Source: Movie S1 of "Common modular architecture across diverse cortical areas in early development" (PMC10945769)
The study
The authors image spontaneous neural activity in several sensory and association areas of the cortex in young ferrets, 7 to 14 days before eye and ear canal opening, to compare how activity is organised across areas early in development.

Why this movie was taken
It is the example recording for prefrontal cortex (PFC), one of five movies, each from a different area. Ferret kits were injected with AAV1.hSyn.GCaMP6s at P13-15, so neurons express the calcium sensor GCaMP6s (brighter when calcium rises, a report of neural activity). At P21-24 the cortex was filmed through a cranial window by widefield epifluorescence, under light isoflurane anaesthesia, in a quiet darkened room with no stimulus. Single greyscale panel, shown as ΔF/F (change relative to baseline fluorescence); widefield imaging pools signal from local populations and does not resolve single cells. Acquired at 15 Hz; the movie shows 10 s at real-time speed. No clock is printed. Scale bar (white, bottom right) 1 mm.

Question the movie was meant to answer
What does spontaneous activity in the early prefrontal cortex look like in space and over time?

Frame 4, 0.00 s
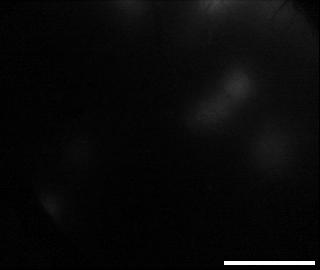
The prefrontal cortex of this ferret kit is just becoming active: several separate neural populations are raised slightly above baseline while most of the tissue between them is quiet. Its neurons express GCaMP6s, so when many fire together, calcium enters through voltage-gated channels and synaptic receptors and the local ΔF/F rises; each glow pools cell bodies and neuropil of many neurons. At P21-24, a week or more before eye and ear canal opening and with no stimulus given, this activity must be generated internally, by cortical circuits alone or with thalamic and other inputs. In young ferret visual cortex, activity forms modular patterns that behave as expected from local excitation with lateral inhibition (PMC11109213); the recording asks whether association cortex, far from the sensory periphery, does something similar.

The active populations here are patches a few tenths of a millimetre wide, two of them joined into an elongated domain, with others fainter or cut off by the window edge. Separate neighbouring patches lie roughly 0.65-0.75 mm apart, which hints at modular organisation. The few frames before this one are nearly dark and the patches brighten through them, so they are the beginning of an event rather than the residue of an earlier one.

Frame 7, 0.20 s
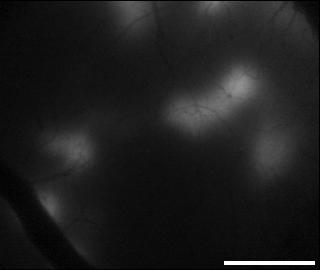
The prefrontal network is igniting: separate neural populations more than 2 mm apart raise their calcium together within 0.2 s. Mostly the same patches brighten in place. The population near the large surface vessel was barely active at first and catches up within a frame or two, and the lower end of the elongated domain extends by roughly 0.2 mm. The tissue between patches rises only slightly, some of it probably scattered light, so no wavefront sweeps across the window.

Recurrent excitation among neighbouring neurons probably amplifies each patch, while inhibition or weaker drive keeps the gaps quiet. The near-simultaneous onset could reflect shared thalamic input or fast cortical coupling; 15 Hz imaging cannot separate these. The patches are still gaining signal in every frame, and because GCaMP6s lags spiking, part of this gain reports spikes fired a little earlier.

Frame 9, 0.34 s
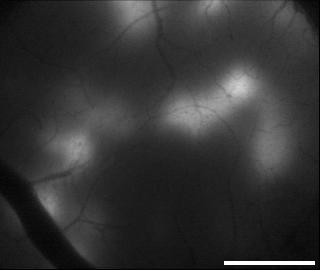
The prefrontal event is still building and now recruits neurons that joined late. A new, weaker population appears in the gap between the patch nearest the large vessel and the elongated domain, about 0.4 mm from the former; it is barely visible at 0.20 s, faint at 0.27 s and clear at 0.34 s. It brightens in place with no front reaching it from either side, so its neurons probably crossed threshold later on converging horizontal input, though a weaker shared drive would look similar. The population on the far side also extends a dim arm toward the elongated domain, linking active modules into a curved chain.

The founding patches brighten further without moving. Tissue between them rises too, enough that small vessels stand out as absorbing shadows; this may be weak widespread firing, neuropil calcium or scattered light. The large central gap stays relatively quiet, so recruitment remains selective.

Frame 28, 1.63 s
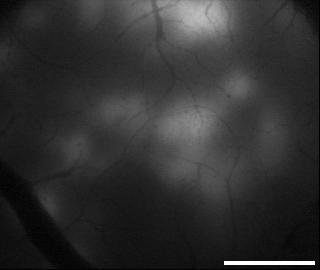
The prefrontal network ends its first event and starts a second with a different set of neurons. From about 0.54 s the original populations fade together in place, roughly at GCaMP6s decay speed, so most of their firing had probably already stopped.

Before that calcium clears, a broad population at the window edge near the branching vessels ignites from 1.09 s and crests near 1.43 s. From 1.29 s the gap population and the lower lobe of the elongated domain rise again, their centres displaced by about 0.1-0.2 mm, while the upper lobe and the patches beside the large vessel keep fading. Then at 1.56 s, with the lower lobe fading again, a separate population ignites inside the central gap, about 0.5 mm beyond the lobe. By 1.63 s this central population is growing and the tissue between it and the lobe fills in. That gap is therefore not inherently silent; it was merely left out of the first event.

Unlike the first, this event unfolds sequentially, suggesting delayed coupling between modules, though staggered shared input is possible. In ferret visual cortex too, most spontaneous events shift between modules and only a minority fit a travelling wave (PMC12160389). The lobes' separate fates suggest that neighbouring groups can join different ensembles, perhaps because the first leaves some neurons refractory or inhibited.

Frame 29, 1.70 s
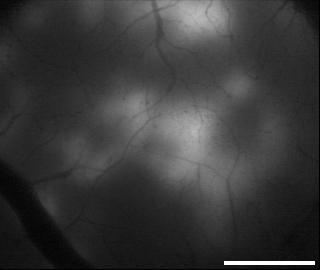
The second event reaches its steepest recruitment so far: within one 67 ms frame, neurons of the new central population and of the tissue between it and the elongated domain's lower lobe raise their calcium sharply. GCaMP6s rises slowly, so a jump this fast implies many neurons firing nearly together. The window-edge population that ignited first barely changes, and the upper lobe stays dim, so this is a local surge, not a general brightening.

The largest gain lies about 0.25 mm nearer the lobe than the site where the central population ignited, so activity is filling in back toward the lobe and joining the two. A weak arm now reaches roughly 1 mm away on the other side. The gap population fires most strongly in a focus about 0.4 mm from its first-event centre, on the side nearer the lobe. Another focus appears beside the branch of the large vessel, while the neighbouring older patch stops fading but stays weak. Local horizontal excitation probably drives the growth around the central population; the separate focus fits longer-range connections or shared input better. The rest of the central gap stays quiet behind a steep edge, suggesting inhibition or missing drive there.

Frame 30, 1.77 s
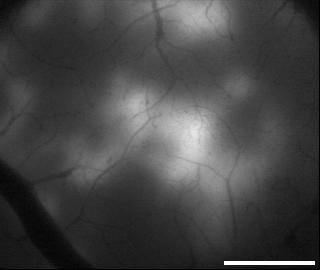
The second event keeps building, now mainly by stronger firing within populations already recruited rather than by invading new ground. In one more frame the central population and the adjoining edge of the lower lobe brighten strongly, their peak shifting less than 0.1 mm, and the gap population and the focus beside the large vessel's branch rise with them. Together they form a nearly continuous arc of active cortex. GCaMP6s is still accumulating, so part of this rise probably reports spikes from the previous frame or two.

Recruitment also appears far away: a patch near the window edge above the large vessel, over 1 mm from the gap population, becomes clear while tissue between stays dim. That favours long-range connections or shared input over purely local spread. The arm on the far side of the central population strengthens too.

The upper lobe barely changes despite its strongly active neighbour, and the dark part of the central gap keeps its steep edge. Both fit local inhibition or missing excitatory links, and the upper lobe may also still be refractory from the first event.

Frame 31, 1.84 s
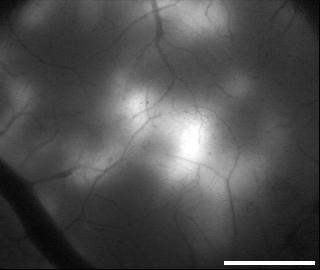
The second event now concentrates in the central population, where neurons raise their calcium so steeply that the core, about 0.2 by 0.35 mm, reaches the top of the display range and its true peak can no longer be read. The strongest activity moves only about 0.1 mm, further from the lower lobe, so this is mainly amplification within an active module. Strong recurrent excitation probably drives it, with GCaMP6s still accumulating from spikes just before.

Other modules keep building too. The gap population and the focus beside the large vessel's branch each gain roughly a fifth to a quarter in this one frame. The remote patch above the large vessel strengthens by about a third, and another in the far window corner, about 1.5 mm from the gap population, becomes clearer. Only the window-edge population that ignited first keeps dimming slowly from its 1.43 s crest, suggesting its firing has already waned. The dark central gap keeps its sharp border beside the strongest activity, which again fits local inhibition or missing excitatory input, and the upper lobe still does not join.

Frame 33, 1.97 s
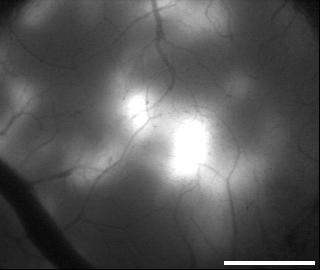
The second event now has two dominant modules, the central population and the gap population, while several weaker ones around them are still gaining. The central core at the display limit grows to about 0.35 by 0.6 mm, mostly along its long axis, yet its dimmer outer border moves only about 0.1 mm. Neurons already recruited are therefore mainly raising their calcium further, though clipping exaggerates the core's apparent growth. The gap population follows, its own core reaching the display limit one to two frames after the central one.

The two cores lie about 0.7 mm apart with a weaker bridge between them, so they remain separate modules. Mutual horizontal excitation probably helps both build, but the lag could equally reflect weaker shared drive.

The focus beside the vessel branch, the remote patch above the large vessel and the tissue toward the vessel fork each rise by roughly 15-20% in these two frames, so strong firing here does not shut down its neighbours. Only the first-ignited window-edge population fades, and the upper lobe stays flat. Selective exclusion of particular modules fits this better than suppression of everything nearby, although inhibition could still set the borders.

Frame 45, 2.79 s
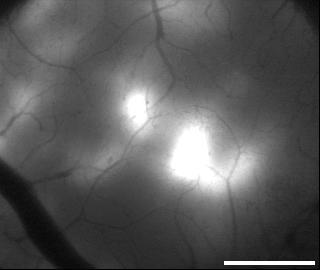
The second event passes its peak in its two main modules while new neurons are still being recruited around them. The central population's clipped core widens until about 2.4 s, then retreats from the end nearest the upper lobe while its base stays saturated. The gap population's core peaks earlier, near 2.2 s, and is smaller by 2.79 s. Slow GCaMP6s decay could sustain much of this glow, so firing may already have fallen.

Decay cannot explain the population beside the vessel fork, about 0.6 mm from the central core: it keeps brightening until about 2.3 s and joins the core's base as a hook around a quieter notch. Horizontal excitation from the central population probably drove it, though delayed shared input is possible. The longer arm nearby fades, so that side is reorganised rather than uniformly invaded.

A brief pulse follows at 2.5-2.65 s: neurons near the far window corner, roughly 1 mm from the gap population, become active together with the gap population's flank and the margin of the central core. The far corner then holds and rises again at 2.79 s, possibly starting another ensemble. The upper lobe and first-ignited population fade overall.

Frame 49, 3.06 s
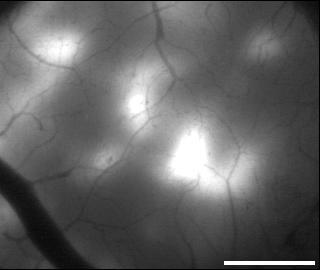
The prefrontal network launches another ensemble before calcium from the second event has cleared. The far-corner population leads: its neurons raise calcium in every frame from 2.86 s, forming a compact module about 0.5 mm wide that is near the display limit by 3.06 s, while a dimmer band strengthens from it toward the large vessel. At 2.99 s a separate module appears near the opposite corner, over 2 mm away. A population across the large vessel also ignites, and the focus beside the vessel's branch brightens again. No wave crosses the dark tissue between them, so long-range connections or shared input fit better than contiguous spread.

The gap population splits its behaviour. Its core keeps shrinking until 2.99 s, while its flank away from the central population begins to brighten and by 3.06 s does so over about 0.3-0.4 mm. That needs fresh firing, probably in neurons less used during the second event. The central population's core shrinks until about 2.99 s and then stops, and its neighbour beside the fork turns upward, so some firing probably resumes there beneath the slow GCaMP6s decay.

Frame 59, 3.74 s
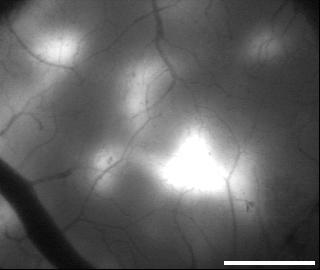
The third ensemble crests and fades while the central population fires again, so activity shifts back to a module whose earlier calcium had never cleared. The far-corner population and the one across the large vessel peak near 3.20-3.33 s and then dim. The gap population's renewed flank activity lengthens its bright core by 3.20 s, but this also decays in place by 3.74 s, so the burst was brief.

From about 3.40 s the central population's saturated core, which had been slowly shrinking, widens again. By 3.74 s its base spans about 0.7 mm, having filled in toward both the vessel fork and the vessel-branch focus, while its tip barely moves. Slow GCaMP6s decay cannot produce this, so these neurons must be firing anew, probably through local recurrence.

The gain forms one arc rather than a spreading front: the base, a thin bridge from it, and the far side of the focus beside the large vessel's branch, over about 0.3 mm, all brighten in the same few frames. Horizontal links may couple these two modules, though shared input could too. The tissue below the bridge stays quiet, so recruitment follows selective paths.

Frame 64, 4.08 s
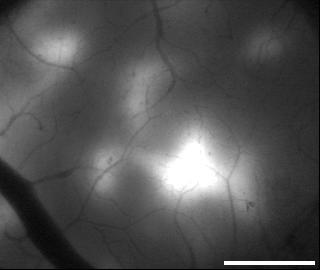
The prefrontal network goes into a shared decline, with no new population igniting, as the central population's second burst ends. Its saturated core holds nearly steady until about 3.88 s, then shrinks: its base narrows from roughly 0.7 to 0.55 mm, mostly by retreating from the vessel fork, and its tip withdraws by less than 0.1 mm. The fork side, filled in last, is thus among the first to drop below the display limit, probably because its neurons were more weakly driven. Clipping hides when the core itself began to fall.

The far-corner, opposite-corner and gap populations dim in place, and the focus beside the vessel branch and its bridge to the central population weaken more gently. This gradual fading fits calcium clearance and slow GCaMP6s decay after most firing has stopped, although some weak firing could persist. Spike adaptation, synaptic depression or inhibition could have ended the burst; the movie cannot distinguish them. The modular layout survives the decay, with no wave moving outward.

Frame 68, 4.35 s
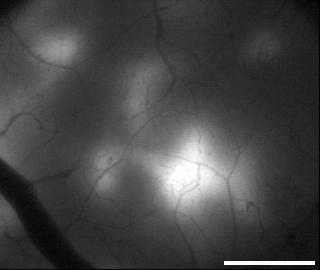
The central population is now clearly past its second burst, and as its calcium clears, the region that fired most strongly becomes readable again. Its clipped core shrinks in every frame, from about 0.55 to 0.3 mm wide, and vessels crossing it reappear. The tip and the side facing the vessel fork drop out first, leaving the strongest signal in the half nearest the focus beside the large vessel's branch. Those neurons probably accumulated the most calcium or stopped firing last, so the retreat need not mean that activity moved.

Decay cannot explain the underside of this population, the flank away from the tip: from 4.22 to 4.35 s a patch there about 0.3-0.4 mm across brightens by roughly 15% while the core falls. A local group is therefore firing anew, on its own and without any other module in the window joining it. Remaining excitation from the burst may have ignited less-used neighbours, though separate input is possible.

The far-corner, opposite-corner and gap populations keep fading in place. The far half of the vessel-branch focus holds its signal, so weak firing may persist there.

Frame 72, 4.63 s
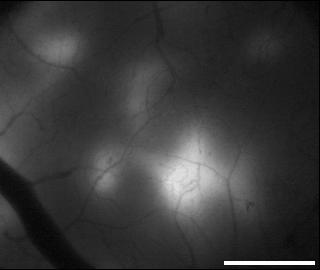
The central population's neurons keep clearing calcium after their second burst, and by about 4.5 s the whole core has fallen back within the display range. What had looked like a sharp hot spot is now a broad plateau spanning most of the population's base, so the strong firing probably involved much of this module rather than one tiny focus. Its outer borders barely move, which fits calcium decaying in place.

The underside follows its own course: it goes on rising to a peak at about 4.42-4.49 s, roughly a fifth above its level before the surge, and only then starts to fall, having lost less than a tenth by 4.63 s. A rise lasting several frames against a falling core confirms fresh firing in a small group there, and its early end shows that the burst was brief.

The vessel-branch focus, especially its half away from the bridge, fades less than the core or the bridge. Any remaining firing there therefore need not depend on drive from the central population. The far-corner and gap populations fade gradually, the opposite-corner one almost to background, and no module elsewhere ignites.

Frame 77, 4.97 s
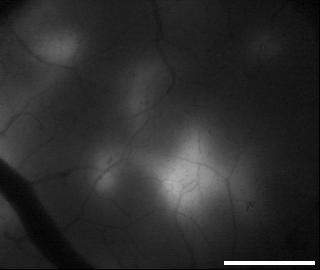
The prefrontal network is in a quiet phase between ensembles: every active module loses calcium together and no new one ignites. The central population dims in each frame from 4.63 to 4.97 s, by roughly a quarter, while its tip, broad base and outer borders stay in place. That pace fits GCaMP6s decay after most firing has stopped, rather than activity moving elsewhere.

The underside, which had surged briefly on its own, now fades with the rest, also by about a quarter. That extra firing stayed local and did not seed a new event. The vessel-branch focus also dims, most of its remaining signal lying in the half away from the bridge, so persistent firing there is now less likely too.

The far-corner and gap populations decline in parallel. With drive apparently low everywhere, the fading calcium still outlines separate modules, a record of which neurons were recruited. Whether the circuit is refractory or simply lacks a trigger cannot be told yet.

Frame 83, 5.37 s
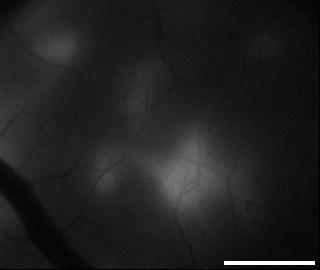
The prefrontal network stays in its quiet phase: no population ignites and calcium keeps clearing in place. The central population dims in every frame, losing roughly a third of its displayed brightness in 0.4 s, yet its tip, base and steep border with the quiet tissue below the bridge do not move. This smooth fall, with a time constant a little over a second, fits calcium clearance and GCaMP6s unbinding with little new firing.

The far-corner and gap populations and the vessel-branch focus fade alongside it, and the bridge dims too. The focus no longer outlasts its neighbours clearly, so its earlier persistence was probably brief residual firing or slower clearance.

No population has gained signal since the small underside surge peaked almost a second ago, the longest such pause so far; earlier ensembles began before the previous calcium had cleared. After two strong bursts, synaptic depression or slow adaptation may be holding the circuit down, but a lull in thalamic or other input would look the same.

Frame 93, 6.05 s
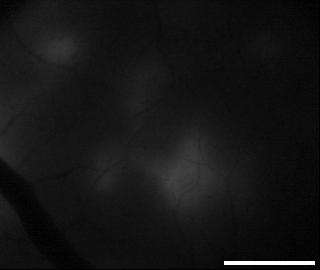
The prefrontal network stays quiet and moves closer to baseline, with no population igniting. The central population loses roughly half its displayed brightness in 0.68 s, smoothly and without shifting its tip or base. That pace fits calcium clearance and slow GCaMP6s decay with little new firing.

The far-corner population fades more gently and is now nearly as bright as the central one, although the latter was far stronger after its second burst. Its decline stalls from about 5.5 to 5.65 s and then resumes, which a simple decay would not do; a little residual firing probably held it up, too weak to start an event. The gap population, vessel-branch focus and bridge are now faint.

Tissue between modules darkens too, so its earlier glow followed the network's activity, as scattered light or neuropil calcium would. The pause since the central population's second burst now exceeds 2 s, broken only by the small underside surge. Spontaneous activity here thus comes as a cluster of overlapping ensembles followed by a lull, though one cluster cannot establish a rhythm.

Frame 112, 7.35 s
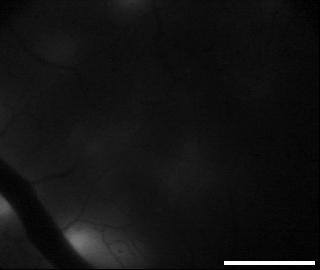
The prefrontal network leaves its lull and starts a new ensemble, weaker than the earlier ones and partly in populations already seen. From about 6.60 s, three populations begin to rise within a frame or two of each other: two about 1 mm apart on opposite sides of the large vessel, and a third at the window edge beyond the gap population, more than 2.5 mm from the lower one and clear by 6.94 s. The one across the vessel had also joined the third ensemble, and the edge one lies within about 0.1 mm of a first-event patch; only the lower one took little visible part before. A dim patch between the vessel branch and the gap population rises slightly as well. With dark tissue between them, long-range connections or shared input fit better than a spreading wave, although activity outside the window is hidden.

The populations then diverge. The one across the vessel levels off after 6.94 s, while the lower one strengthens in a second step from 7.21 s and by 7.35 s extends a weaker flank about 0.8 mm from the vessel, silhouetting small vessels. Local recurrence probably drives this growth.

The central and far-corner populations meanwhile fade almost to background. Leaving them out would fit lingering depression or adaptation after heavy firing, but a different pattern of input could also explain it. The network as a whole was evidently not too depressed to ignite.

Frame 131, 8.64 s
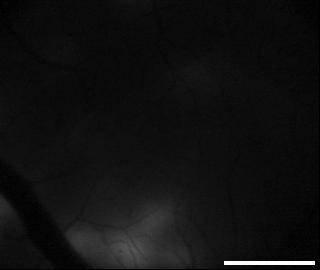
The fourth ensemble fades, and its flank then re-ignites together with neurons that had taken little part in it. The population beside the large vessel and its flank crest by about 7.5 s, then dim in place at a pace that fits slow GCaMP6s decay after most firing has stopped. The populations across the vessel and at the window edge fade in parallel. During this crest a faint patch more than 1.5 mm away, in front of the elongated domain's former site, brightens slightly and then dims.

From about 8.23 s the flank stops fading and a weak new arm of active cortex begins to rise beside it; between 8.50 and 8.64 s both brighten sharply. The arm lies about 0.75 mm from the founding population and extends away from the large vessel, with fine vessels silhouetted against it. The founder keeps fading until 8.50 s and then gains little, so neurons are firing anew in the flank and arm, not merely retaining calcium. Lingering excitation from the first burst could have spread horizontally into less-used neighbours while the founder was still depressed or adapted, but fresh shared input is equally possible. The faint distant patch is visible again, still too weak to link confidently with this event.

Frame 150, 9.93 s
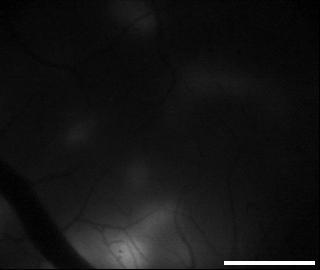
The prefrontal network turns the local re-ignition into a distributed fifth ensemble. By 8.84 s, neurons in the arm and flank fire strongly alongside a curved band about 1 mm long, a compact patch on the near side of the window and another at the far edge, some 2.3 mm from the arm. The band grows from the faint patch seen before, so that patch was probably part of this event. The founder brightens with them from 8.71 s and peaks near 9.18 s, so any depression there was incomplete. Dark gaps between modules again favour long-range coupling or shared input over a travelling wave.

Three of these sites return from the first event: the compact patch and the far-edge patch lie within about 0.15 mm of first-event patches, and the band overlaps the upper lobe of the elongated domain. The same local groups can evidently join different partners.

A small population about 0.5 mm from the arm joins later, from about 9.05 s, and peaks by 9.25 s, probably through delayed horizontal or shared drive. The distant modules and the arm then fade in place, consistent with GCaMP6s decay. From 9.66 s, however, the flank brightens again, most strongly toward the edge of the imaged field, implying renewed local firing that may extend beyond view. Modules thus recombine repeatedly rather than following one fixed pattern.

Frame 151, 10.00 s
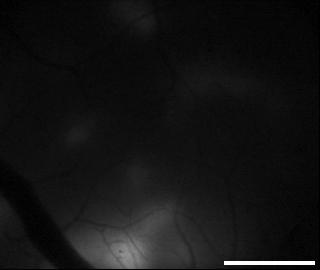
The prefrontal network keeps its last local burst going in this final 67 ms: the flank still brightens, most of all toward the edge of the imaged field, and the nearest part of the founding population turns upward with it. The arm, the distant modules and the small late-joining population all dim slightly at the same moment, so this is fresh firing in one corner of the tissue, not a general brightening. It has not recruited the neighbouring modules so far, and because the strongest gain lies at the field edge, its origin may be outside view.

The recording ends with this burst still growing and calcium from the fifth ensemble still clearing elsewhere, so whether it stays local or seeds another ensemble cannot be seen. Over these 10 s, early prefrontal cortex produced modular, spatially distributed events without any stimulus. That resembles the modular activity known from young ferret visual cortex, where local excitation with lateral inhibition is supported by experiment (PMC11109213). A similar mechanism could act here, but this movie does not test it.

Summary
Local groups of prefrontal neurons fire together without any stimulus, and GCaMP6s reports each group as a module a few tenths of a millimetre to about 0.7 mm wide. Separate modules more than 2 mm apart ignited nearly together in the first event (0-0.5 s). A second ensemble then built in sequence (1.09-2.4 s): a window-edge population, then the gap population and lower lobe, then at 1.56 s a separate central population about 0.5 mm beyond the lobe, in tissue that had been quiet. A third (about 2.5-3.3 s) was led by the far-corner population, and the central population fired again from 3.40 to 3.88 s. After a small local surge at 4.3-4.5 s, no population ignited for about 2 s while calcium cleared in place. A fourth ensemble (from 6.60 s) and a fifth (8.23-9.25 s) combined new tissue near the large vessel with sites used before, and the flank near the vessel brightened again from 9.66 s to the end. Recurrent excitation within modules, selective long-range coupling or shared input, and suppression between modules probably produce this pattern, but the movie does not separate them.

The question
Spontaneous activity in early prefrontal cortex is modular, distributed and recurrent. Several patches rise together across millimetres, separated by quieter tissue, and events differ in which modules join (1.77, 3.74 and 9.93 s). Activity mostly brightens and fades in place; limited local spread occurs, but no wave crosses the window. In time, overlapping ensembles alternate with a lull (5.37 s). The movie answers the question clearly in descriptive terms for this animal. It answers only partly for a regular spacing, a rhythm or stable correlations, which need longer recordings and more animals. Slow GCaMP6s decay, scattered light, display clipping, light isoflurane and activity outside the window limit precise timing, size and origin.

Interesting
Some first-event sites return about 8 s later with new partners. The fifth ensemble's compact patch and far-edge patch lie within about 0.15 mm of first-event patches and its band overlaps the upper lobe, so its pattern correlates moderately with the first event (about 0.4). The third ensemble shows no such match to the first (about 0). This could mean a limited set of modules that recombine. I am fairly sure of the positions and unsure of the rule. Correlation maps from long recordings would test it.

The two lobes of the elongated domain rise together at first, but the upper one stays out of the second event, and the strongest activity arises in a separate neighbour inside the former gap. They may be modules that couple conditionally. The separation is clear, its repeatability unknown. Two-photon imaging and local optogenetic stimulation could test the coupling.

The central population fires two strong bursts within about 2.5 s, then shows no clear burst through the rest of the movie. Activity-dependent depression is possible, but one sequence is weak evidence. Inter-event statistics, electrophysiology and thalamic silencing could separate depression from changing input.

